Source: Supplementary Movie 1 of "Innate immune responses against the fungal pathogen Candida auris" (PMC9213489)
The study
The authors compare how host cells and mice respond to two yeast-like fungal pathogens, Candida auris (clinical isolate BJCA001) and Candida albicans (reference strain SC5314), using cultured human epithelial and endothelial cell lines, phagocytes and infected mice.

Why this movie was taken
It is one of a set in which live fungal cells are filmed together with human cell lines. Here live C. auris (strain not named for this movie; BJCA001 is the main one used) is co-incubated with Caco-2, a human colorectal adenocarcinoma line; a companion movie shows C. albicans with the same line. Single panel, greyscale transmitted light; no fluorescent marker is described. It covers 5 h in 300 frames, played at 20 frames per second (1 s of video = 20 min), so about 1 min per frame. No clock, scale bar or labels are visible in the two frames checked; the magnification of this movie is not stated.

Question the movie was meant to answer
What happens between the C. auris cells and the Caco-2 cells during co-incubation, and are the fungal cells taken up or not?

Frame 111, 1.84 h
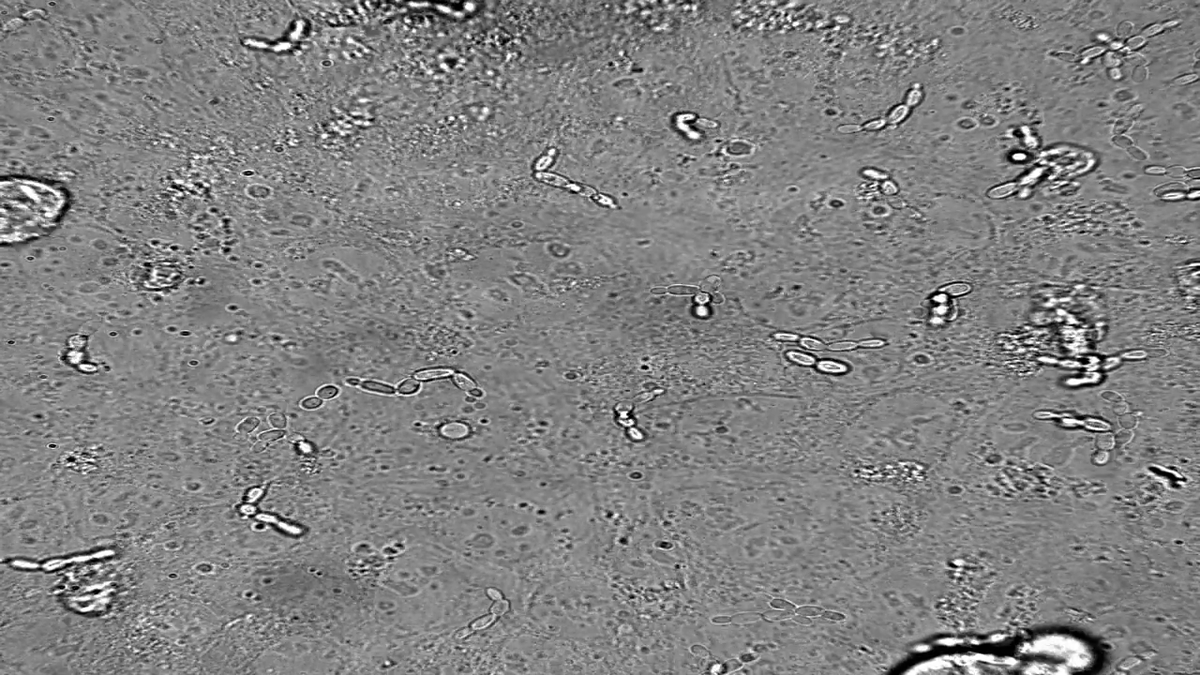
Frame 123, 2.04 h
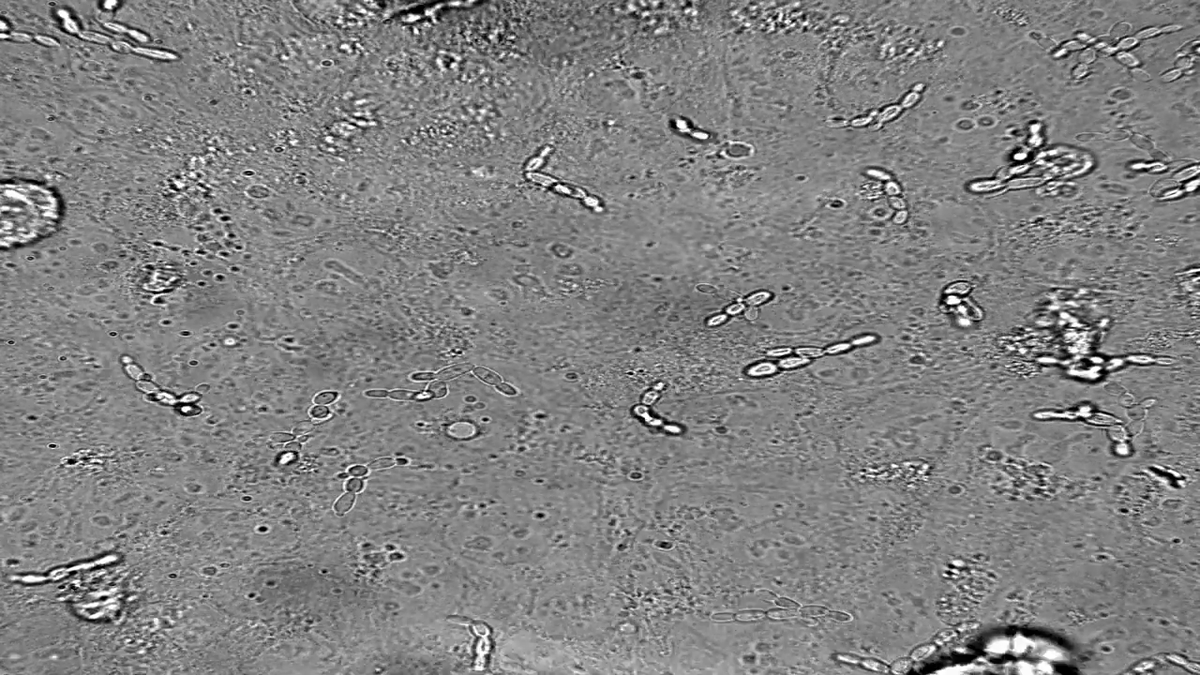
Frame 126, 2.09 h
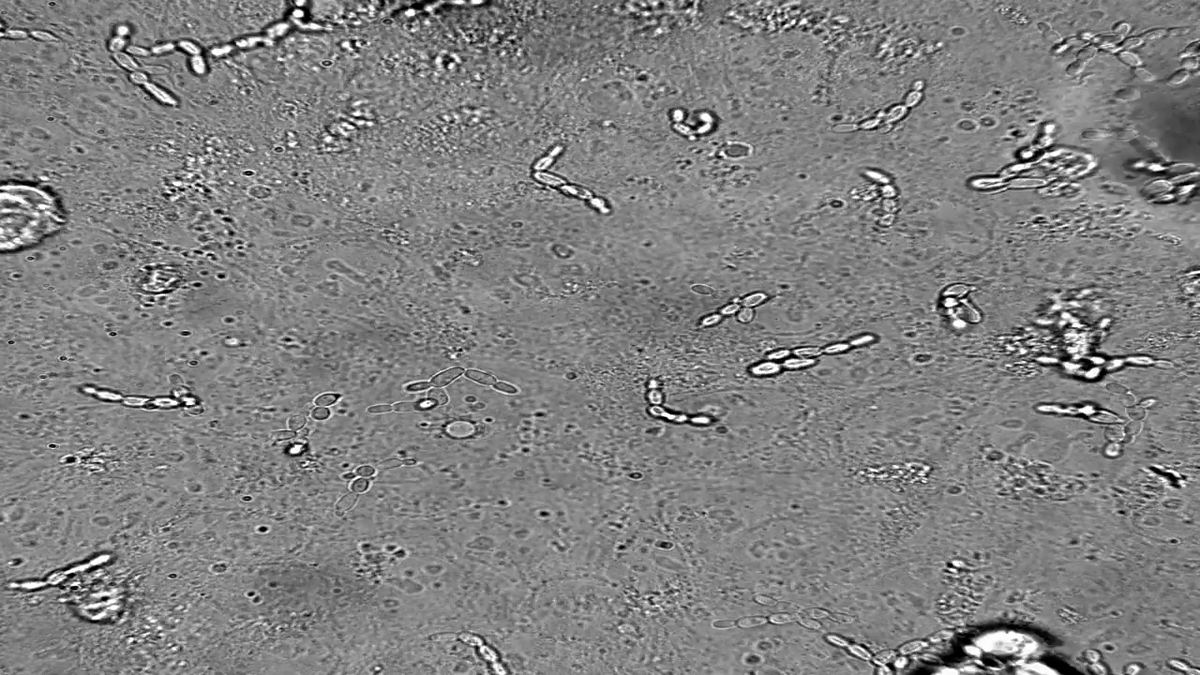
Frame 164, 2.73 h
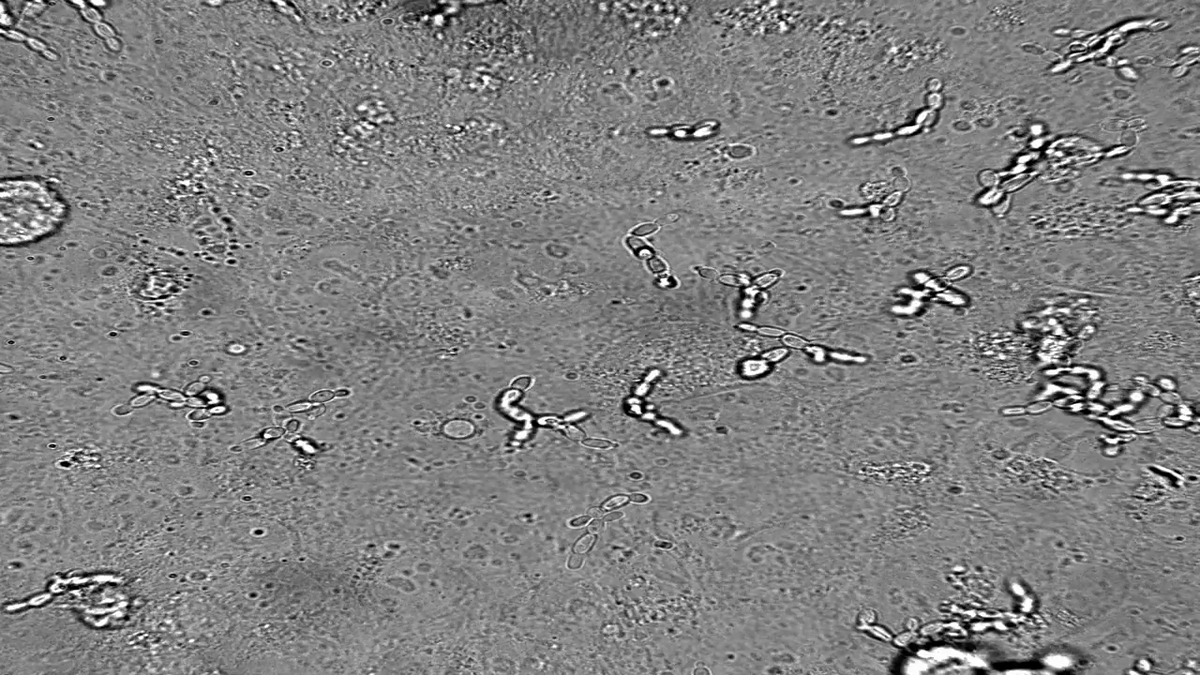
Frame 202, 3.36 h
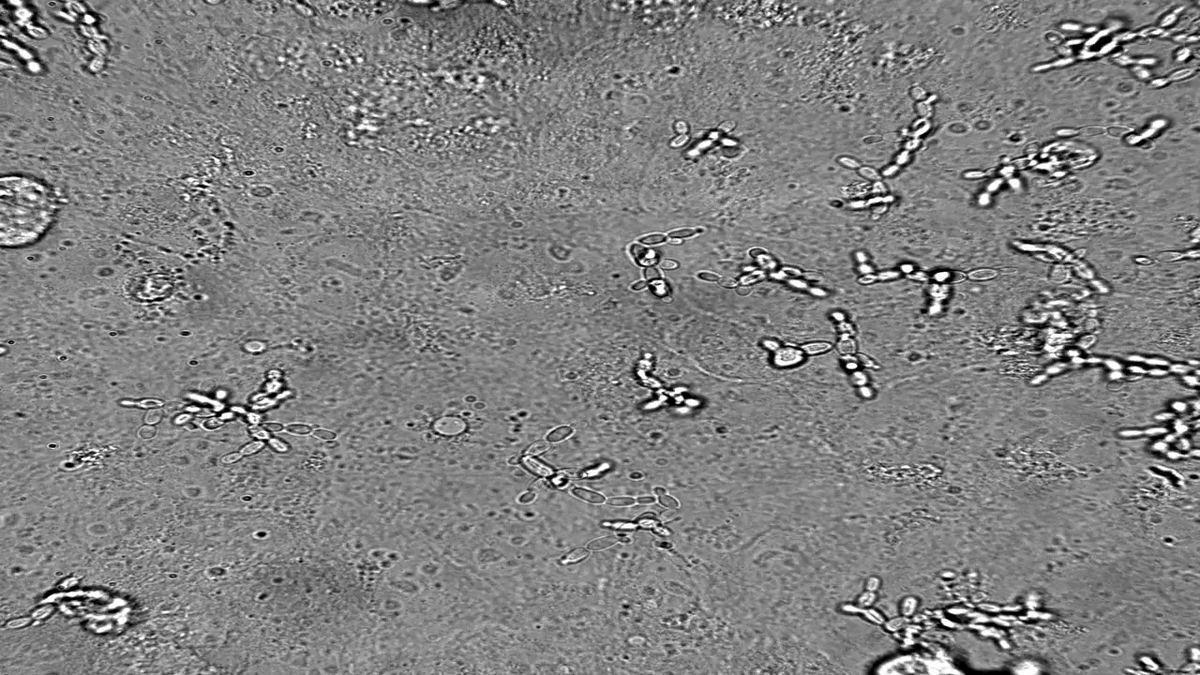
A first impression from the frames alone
One C. auris cell swells over more than an hour, then bursts within about a minute while its attached neighbour stays intact. Seen: a cell in a paired group is already large and round at about 1.6-1.8 h. It is clearly swollen from about 2.1 h and becomes a bright pear with a knob by 3.3 h. It collapses at 3.70-3.71 h to a crumpled outline that persists to at least 4.6 h. Established: loss of refractility and shape together fits lysis. Inference: slow swelling before abrupt failure suggests a wall or cytokinesis defect, or osmotic failure at a bud that could not complete, rather than random death. The intact neighbour argues against a general toxic effect. It is a single event, so frequency is unknown.

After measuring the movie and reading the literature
Stalled yeast mother shrinks, then its daughter bursts
In a five-hour film of the fungus Candida auris on gut cells, one yeast mother and her attached daughter stopped multiplying; the daughter swelled, the mother changed abruptly, and about ten minutes later the daughter burst between two frames, a sequence seen once.

What could not be tested comes first. This is one burst in one mother-bud pair in one C. auris movie. The five companion movies I opened were all C. albicans, no other could be opened, and there is no stain, yeast-only control or osmotic test. My event detector missed the known burst, so it cannot establish absence.

Within those limits, a yeast cell really does burst. A bright, pear-shaped cell with a knob is present at frame 222 and is a crumpled, thin outline at frame 223, with the background unchanged. The outline lasts to at least frame 290 without refilling or budding. This is lysis, not a change of focus.

Two parts of the first account need changing. First, the frames appear stretched sideways by about 1.8, so cells look round when upright and slender when lying flat. By area, the cell was not swollen at 1.6-1.8 h; it was similar to its mother. It was level until about 2.36 h, then grew about 1.6-fold by 3.70 h. Some of that may be halo, because the cell rose out of focus, and two comparison cells gave larger, unreliable areas.

Second, the attached neighbour was not unchanged. The swollen cell began as a bud on it. By eye the mother made no further bud, while the group beside them built a branching chain. From frames 209 to 213, about ten minutes before the burst, her area fell about 16-18% and her interior turned dark and granular and stayed so. Against this, her area had dipped to 281 at frame 178 and recovered, so the lasting change of interior is the better evidence. Whether she died is not shown.

The best reading is a stalled pair in which the daughter kept enlarging until it lysed. The sequence is seen; the cause is untested. A defect shared by the pair is only modestly favoured over an accident to one cell, and a septum fault cannot be claimed, since staying attached is normal for most cells here. An open neck is not excluded, but the daughter shows no step in size when the mother shrinks.

The paper uses the movie only for lack of endocytosis; Fig. 2, Supplementary Fig. 5 and the passages read report no bursting. The nearest paper opened shows lysis of wall-defective S. cerevisiae; failed separation is known in C. auris. What remains new is the order of events in one pair: a modest example of a known kind.

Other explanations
1) Tilted or stacked cells, or focus change, mimicking swelling and collapse. For: B rises out of focus, the frames are stretched, and A's area fluctuated at frame 178. Against: crumpled outline persisting over an hour, unchanged background, A unchanged at 222-223. About 5% for the collapse; about 25% that it explains much of the area gain.
2) B's wall fails by chance and A is unrelated (the first reader's version). For: only B bursts. Against: A stops budding and its interior darkens before B bursts. About 25%.
3) A and B share cytoplasm through an open neck, and A empties into B. For: they stay joined, and A loses about 70 px^2. Against: B shows no clear step at frames 210-213 (620-693, noise about 10%), and most of B's enlargement precedes A's drop. About 10%; not excluded.
4) Killing by the Caco-2 cells or the medium. For: the yeasts lie on or near host cells. Against: the touching yeasts keep growing. No yeast-only control. About 10%.
5) Light or heat damage from imaging. For: minute-interval imaging. Against: no other affected pair was noticed. About 5%.

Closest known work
Nearest opened: PMC8703914 (passages read): S. cerevisiae lacking Wsc1 die by loss of wall and membrane integrity, suppressed by osmotic support. Same: yeast lysis. Differs: mutant diploids and zygotes of another species, with an established cause. Left as new: only the order of events in one C. auris pair (mother changes, then bud bursts), not the fact of lysis.
PMC10944540 (passages read): C. auris, including BJCA001, evolves aggregating forms through division and wall gene mutations. Differs: no bursting event in the passages returned.
PMC8664941 (passages read): C. auris ACE2, TAO3 and CHS2 disruption gives attached cells; ACE2 and TAO3 loss lowers CTS1 expression. Differs: no lysis event in the passages returned.
PMC4990711 (passages read): some C. auris isolates fail to release daughters. Differs: no such death in the passages returned.
PMC10269544 (abstract only): S. cerevisiae ptc1 mutants with excess Slt2 signalling, failed separation and asymmetric arrest; not opened.

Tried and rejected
A detector for sudden loss of contrast, run on the main and five C. albicans movies, returned mostly moving cells and did not list the known burst, so its silence means nothing. Apparent narrowing of A between frames 102 and 116 was mainly the sideways stretch as the pair turned, although the area also read 412 at frame 98 and 345 at frame 116. Transfer from A to B: A drops, B shows no matching step above noise. A's area reached 281 at frame 178 and recovered, which goes against using area alone. Yeasts at x 420-450, y 490-530, frames 118-132, come in and out of focus and do not lyse. Population area comparison was limited by bad contours, and two cells read larger than B. Other C. auris movies could not be opened.

